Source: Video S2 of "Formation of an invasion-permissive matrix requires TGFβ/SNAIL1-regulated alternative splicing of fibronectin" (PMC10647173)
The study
The authors let mouse embryonic fibroblasts (MEFs) deposit three-dimensional extracellular matrices, remove the fibroblasts, and seed other cells on what remains. They compare matrices from fibroblasts whose fibronectin always includes (EDA+) or always lacks (EDA–) a segment called extra domain A.

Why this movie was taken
It is one of three recordings of the same tumour cells on different substrates: bare glass, EDA– matrix and EDA+ matrix. This file is listed as the EDA– case. EpRas cells (Ras-transformed EpH4 breast cells) were plated on decellularized matrix made by EDA– MEFs treated with 5 ng/mL TGFβ, and filming began 24 h later. It is a single greyscale field of view that looks like phase contrast, with no fluorescent marker visible. Images were taken every 15 min overnight; the file has 61 frames, about 15 h if each frame is one time point. No clock or scale bar is visible in the two frames checked.

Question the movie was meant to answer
How do EpRas cells move and arrange themselves relative to one another on this matrix?

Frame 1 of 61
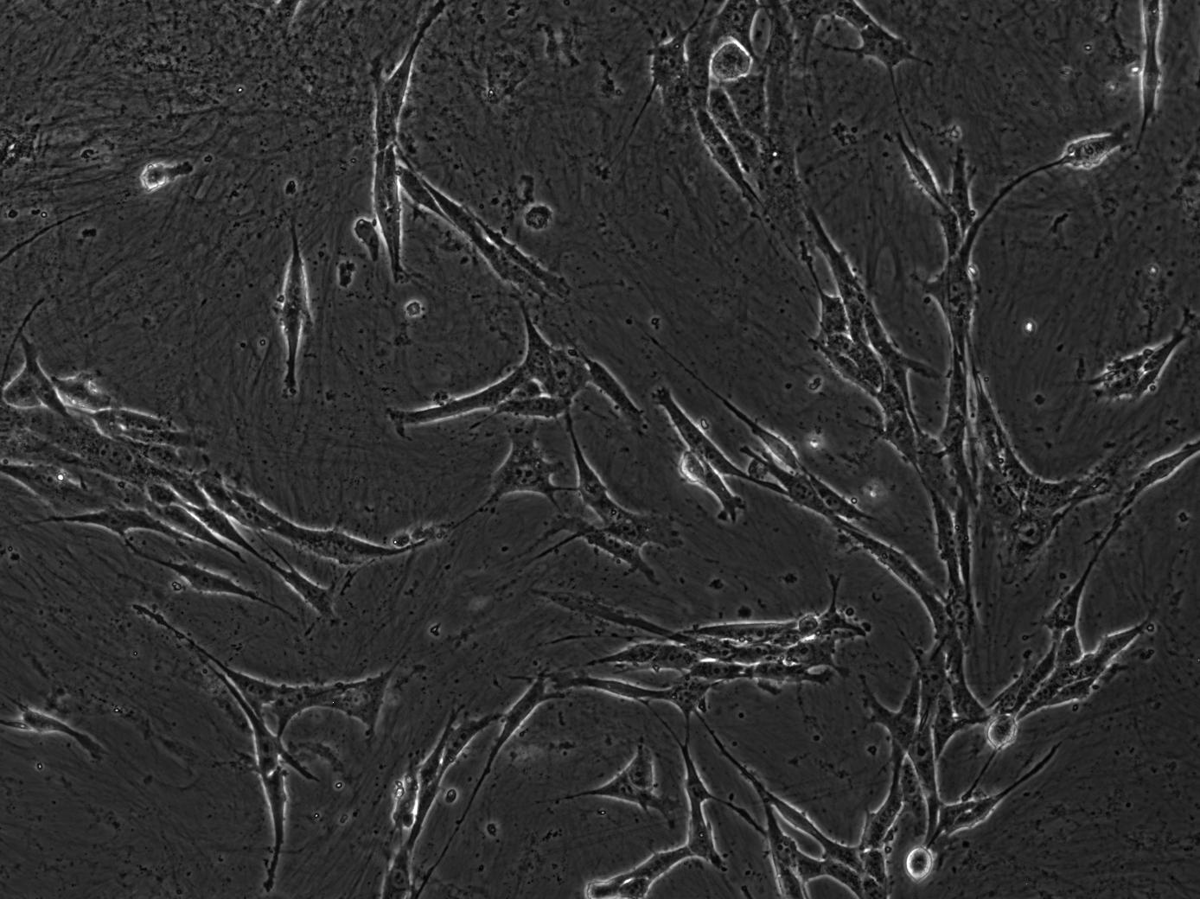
These are EpRas cells, mouse mammary epithelial cells driven by oncogenic Ras, living on a matrix that fibroblasts built and left behind. Such cells grip fibronectin through integrins, link those adhesions to actomyosin, and crawl by extending a front and retracting a rear, while cell–cell adhesion decides whether they travel together or alone. From other work, Ras with TGFβ can push this line from epithelial toward mesenchymal behaviour, and fibronectin's EDA segment offers extra integrin-binding sites and may help matrix store latent TGFβ. Here EDA is absent, so the movie probes how the cells move and associate without it.

After 24 h of settling, the cells are well spread and mostly spindle-shaped, with long tapered processes, rather than packed in cobblestone islands. Many line up side by side or end to end in cords that meet at branch points, leaving open matrix between them; a few sit alone. Fine fibrils cross this open ground, and some cells seem to run parallel to them, so the matrix is probably guiding their shape, though mutual contact could also align them. A few rounded, phase-bright cells may be dividing or loosely attached. One frame cannot show whether the cords are stable or streaming.

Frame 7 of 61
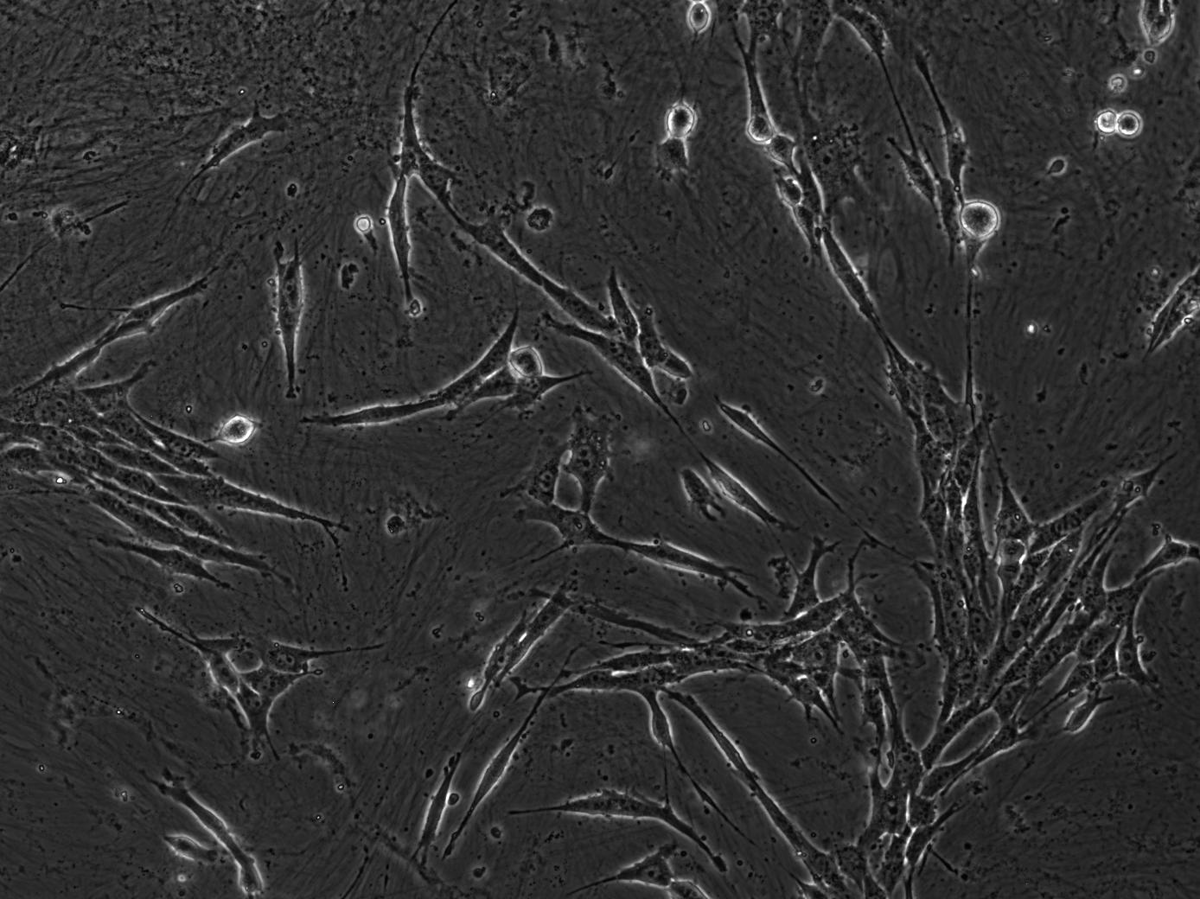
The EpRas cells are highly motile and keep exchanging neighbours, so the cords are streams rather than fixed structures. Over about 90 minutes, cells drain down the long upright cord, leaving one thin process where several bodies lay, while cells collect at the branch point below in a fan of closely packed, parallel spindles. Probably actomyosin pulls the rears in as fronts crawl along neighbours or fibrils, and cell–cell contacts yield without being lost; this looks more like loose streaming than a cohesive epithelial sheet. The left-hand sheaf stays bundled although its longest tip withdraws, and one lone spindle hardly moves, so motility varies between cells.

The cells are also proliferating: several round up and become doublets within a frame or two, which supports division for some of the bright cells noted earlier. The cell at the upper fork has just pulled in its branch and rounded, keeping a long tether; it may be entering mitosis, but no division is visible yet.

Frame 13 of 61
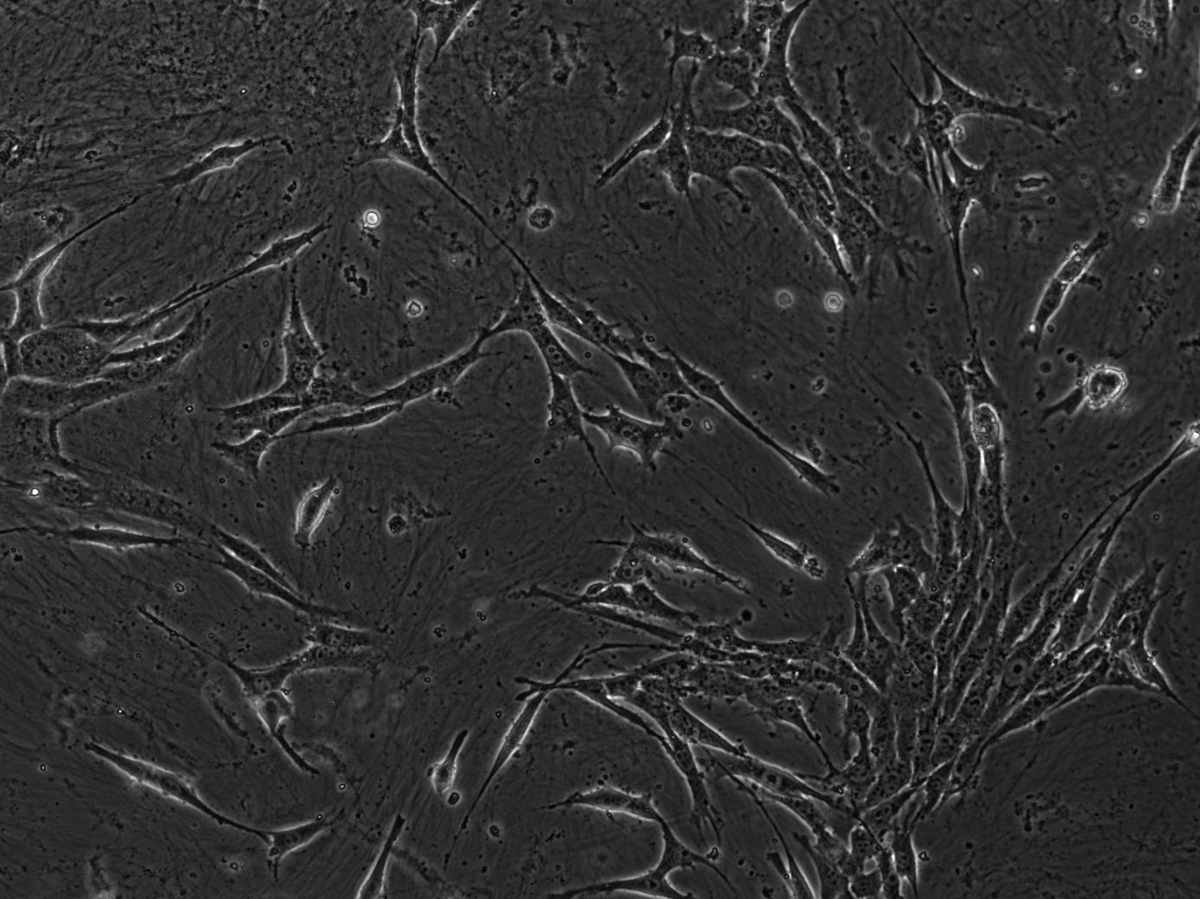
The streaming network is now breaking and remaking its links, so contacts between EpRas cells look adhesive but short-lived. The long spindle joining the upper cluster to the fan thins to a thread and lets go within about 45 minutes; the cluster then pulls back and spreads broad, ruffled fronts. Probably the pull between groups moving apart overcame that contact. Alongside it, cells from the upper fork stretch down the tether and briefly form a solid bridge, which then thins again. The left-hand sheaf comes apart, while central cells touch the formerly isolated spindle and join it into a branched chain, which suggests cells find partners by contact.

The rounded fork cell flattens, then a bright doublet stands in its place and re-spreads as spindles, which fits the suspected division, though the brief flattening leaves identity uncertain. One cell beside the left sheaf rounds twice without producing a visible pair, so rounding here does not always mean mitosis.

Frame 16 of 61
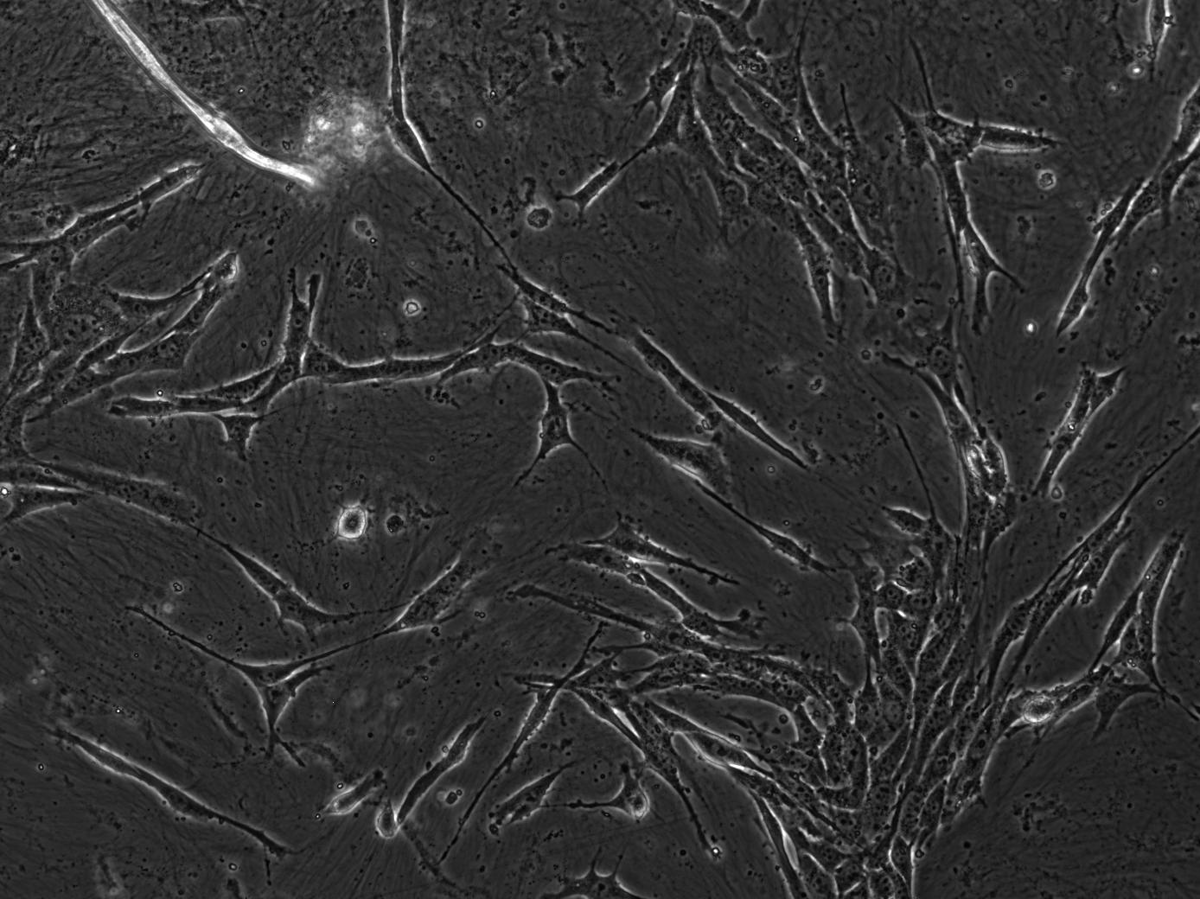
The EpRas cells keep trading links, but the changes are local: the dense fan persists while loose cells around it rearrange. Below the left-hand group, a cell crawls away from its branched neighbour within 45 minutes, yet a long thin process still joins them, so a contact can outlast the separation of cell bodies. The central cells pull into a continuous cord with smooth, concave edges, which suggests actomyosin tension along it. A star-shaped cell narrows and lines up end to end with the lone spindle, which now reaches the fan. The upper cluster's broad fronts slim into parallel strands, so spreading there was temporary.

Rounding continues. The spindle below the central cord becomes a sphere over about 30 minutes, possibly entering mitosis, but has not split. On the fan's stem a round cell gives way to bright, elongated bodies, probably daughters. The bright strand and fluffy mass drift in too fast for cell growth and are probably floating material.

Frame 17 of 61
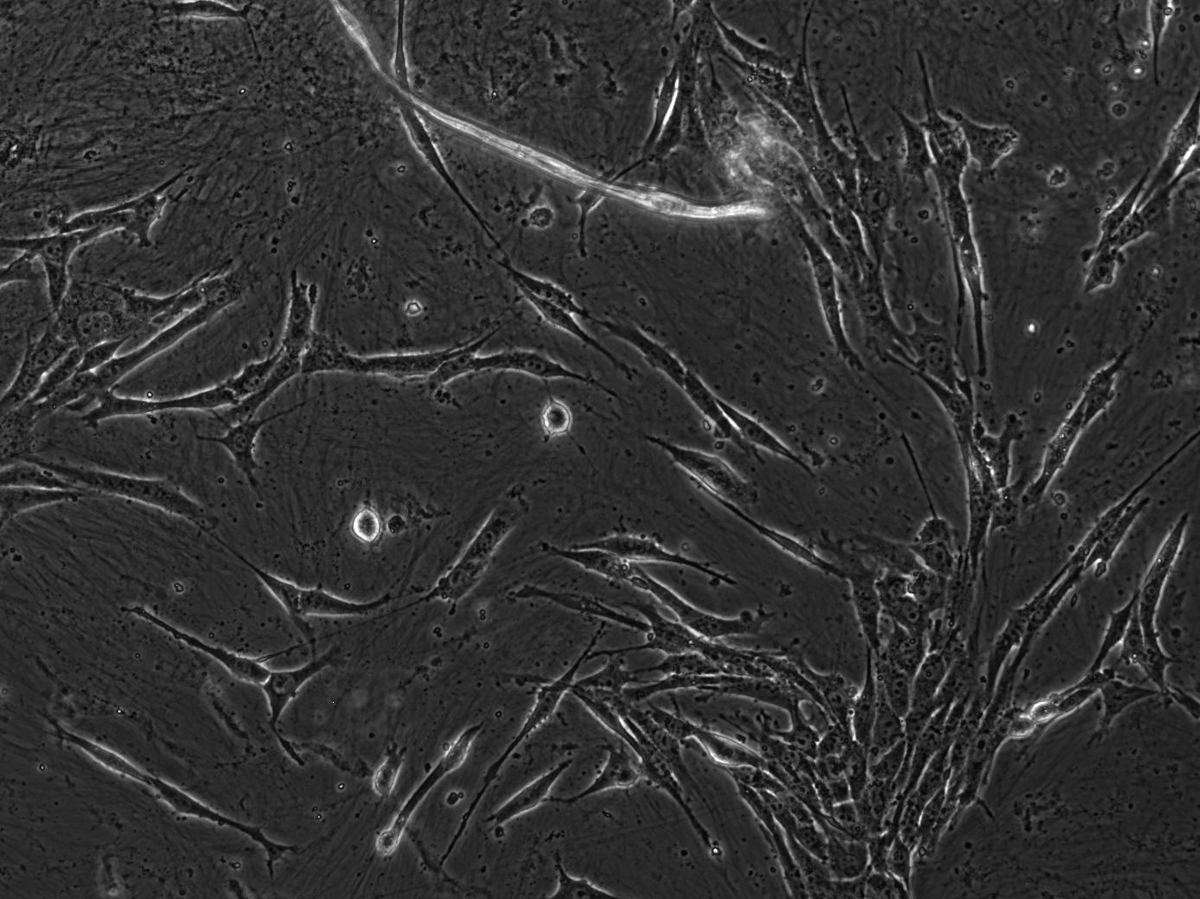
A second EpRas cell probably enters mitosis. The star-shaped cell hanging from the central cord becomes a phase-bright sphere within one 15-minute interval, leaving thin threads to the cord and to its former lower tip. In other cells, mitotic rounding comes from adhesion disassembly plus rising cortical actomyosin tension and internal pressure, while retraction fibres keep the cell anchored for re-spreading; the smooth outline argues against blebbing death. The sphere that formed earlier rounds further but has not split. Beside the fan, one rounded cell becomes a bright, touching doublet, which fits cytokinesis. On the fan's stem, the suspected daughters are flattening.

Contacts keep turning over meanwhile. The paired spindles above the cord close their gap with the next spindle, extending an end-to-end chain. The long process below the left-hand group lets go and shortens, so that link survived cell separation only briefly. The strand and fluffy mass sweep onward together, supporting floating material.

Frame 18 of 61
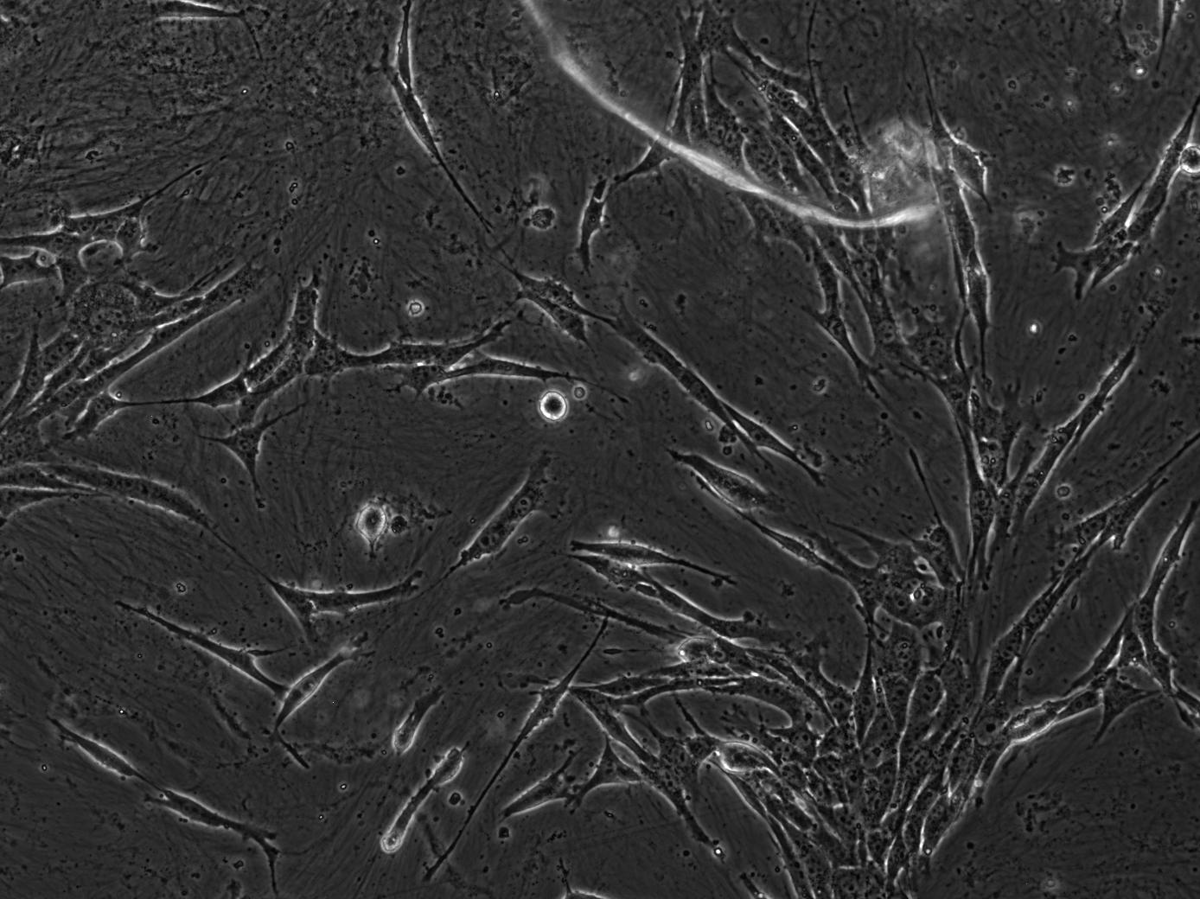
The two rounded EpRas cells now follow different courses. The one below the central cord's right end stays a smooth, bright sphere with its long threads no longer visible, consistent with continued mitotic rounding, though detachment is possible. The earlier sphere dims, becomes uneven and puts out a short process without an obvious pair of daughters. It may be re-spreading without dividing, or have daughters stacked in depth. Beside the fan, the doublet flattens into elongated bodies within 15 minutes, supporting division and rapid rebuilding of adhesions. A new round cell appears at the far-right sheaf.

Elsewhere, cells redistribute along existing links. At the central cord's left end, a cell body has shifted toward the left-hand group, leaving a thin neck, while the right end reaches toward the paired spindles, one of which withdraws its long tail. Such paired extension and retraction probably reflects actin-driven protrusion and actomyosin contraction. The lower-left branched cell becomes a spindle, apparently still touching its neighbour, so polarity changes faster than contacts are lost here.

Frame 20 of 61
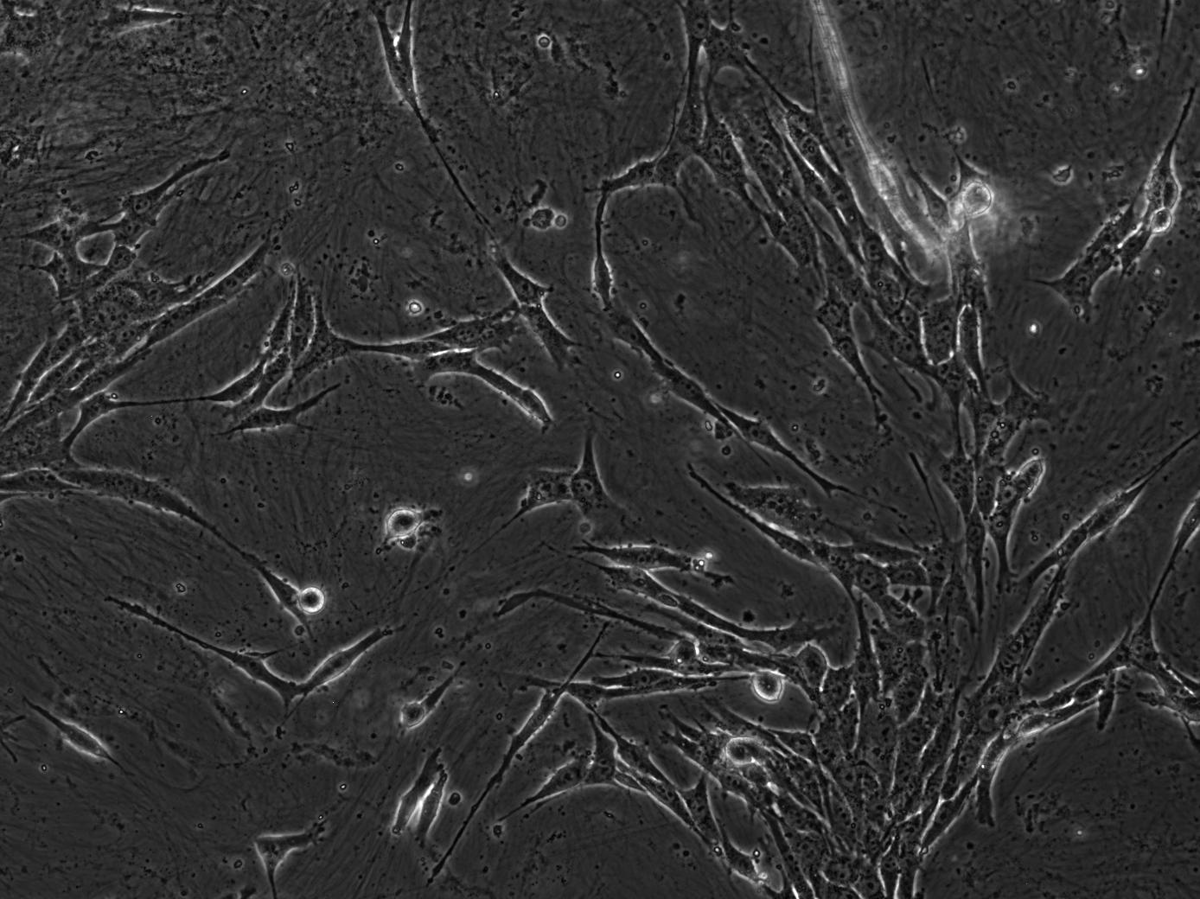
The EpRas cells keep the network going by swapping partners. The star-shaped cell at the central cord's right end lets go of the diagonal chain but holds the cord, while the spindle hanging from the upper cluster stretches downward and reaches, or nearly reaches, the chain's freed end. Front protrusion along the matrix, with contraction behind, probably drives this. At lower left, two end-to-end spindles separate and shorten, so links are also lost.

The rounded cells weaken my mitosis reading. The sphere below the cord dims, then disappears without visible daughters as a neighbouring spindle occupies its place; it may have re-spread, merged into that outline or detached. The earlier sphere flattens, then a round body reappears there, either the same cell rounding again or another settling on it. Fresh spheres appear below the left-hand group and beside the fan. Near the lone spindle, an elongated body becomes two parallel cells, a better candidate for division.

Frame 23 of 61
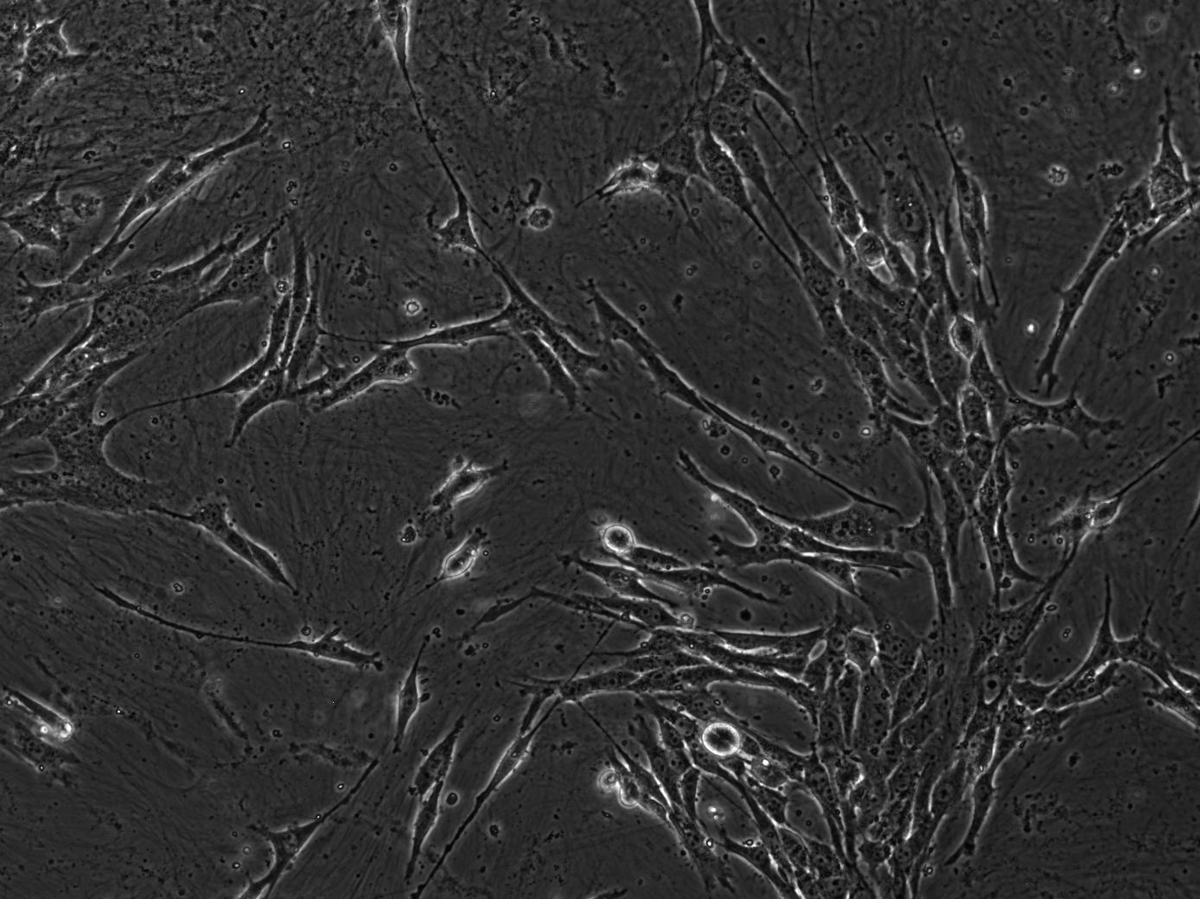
The EpRas cells pair division with constant partner exchange, and a fairly complete division sequence is now visible. On the spindle running up from the fan's right side, a cell rounds, becomes a doublet within 15 minutes and flattens by the next frame. That order fits mitotic rounding, cytokinesis and renewed integrin adhesion. The sphere in open matrix instead re-spreads as one elongated cell with no visible daughter; the body below it arrived while it was still round, probably after leaving the V-shaped pair. The large sphere in the fan stays round for 45 minutes.

The fan also recruits: the two lone cells above it separate, crawl down and appear to join its upper edge, where a cell then rounds. The bridge I thought was forming from the upper cluster fails, as that spindle pulls back into a bright, compact body. Protrusion therefore tests more contacts than it keeps, perhaps because adhesion must outlast rear contraction. The strand and fluffy mass have vanished, confirming they were floating.

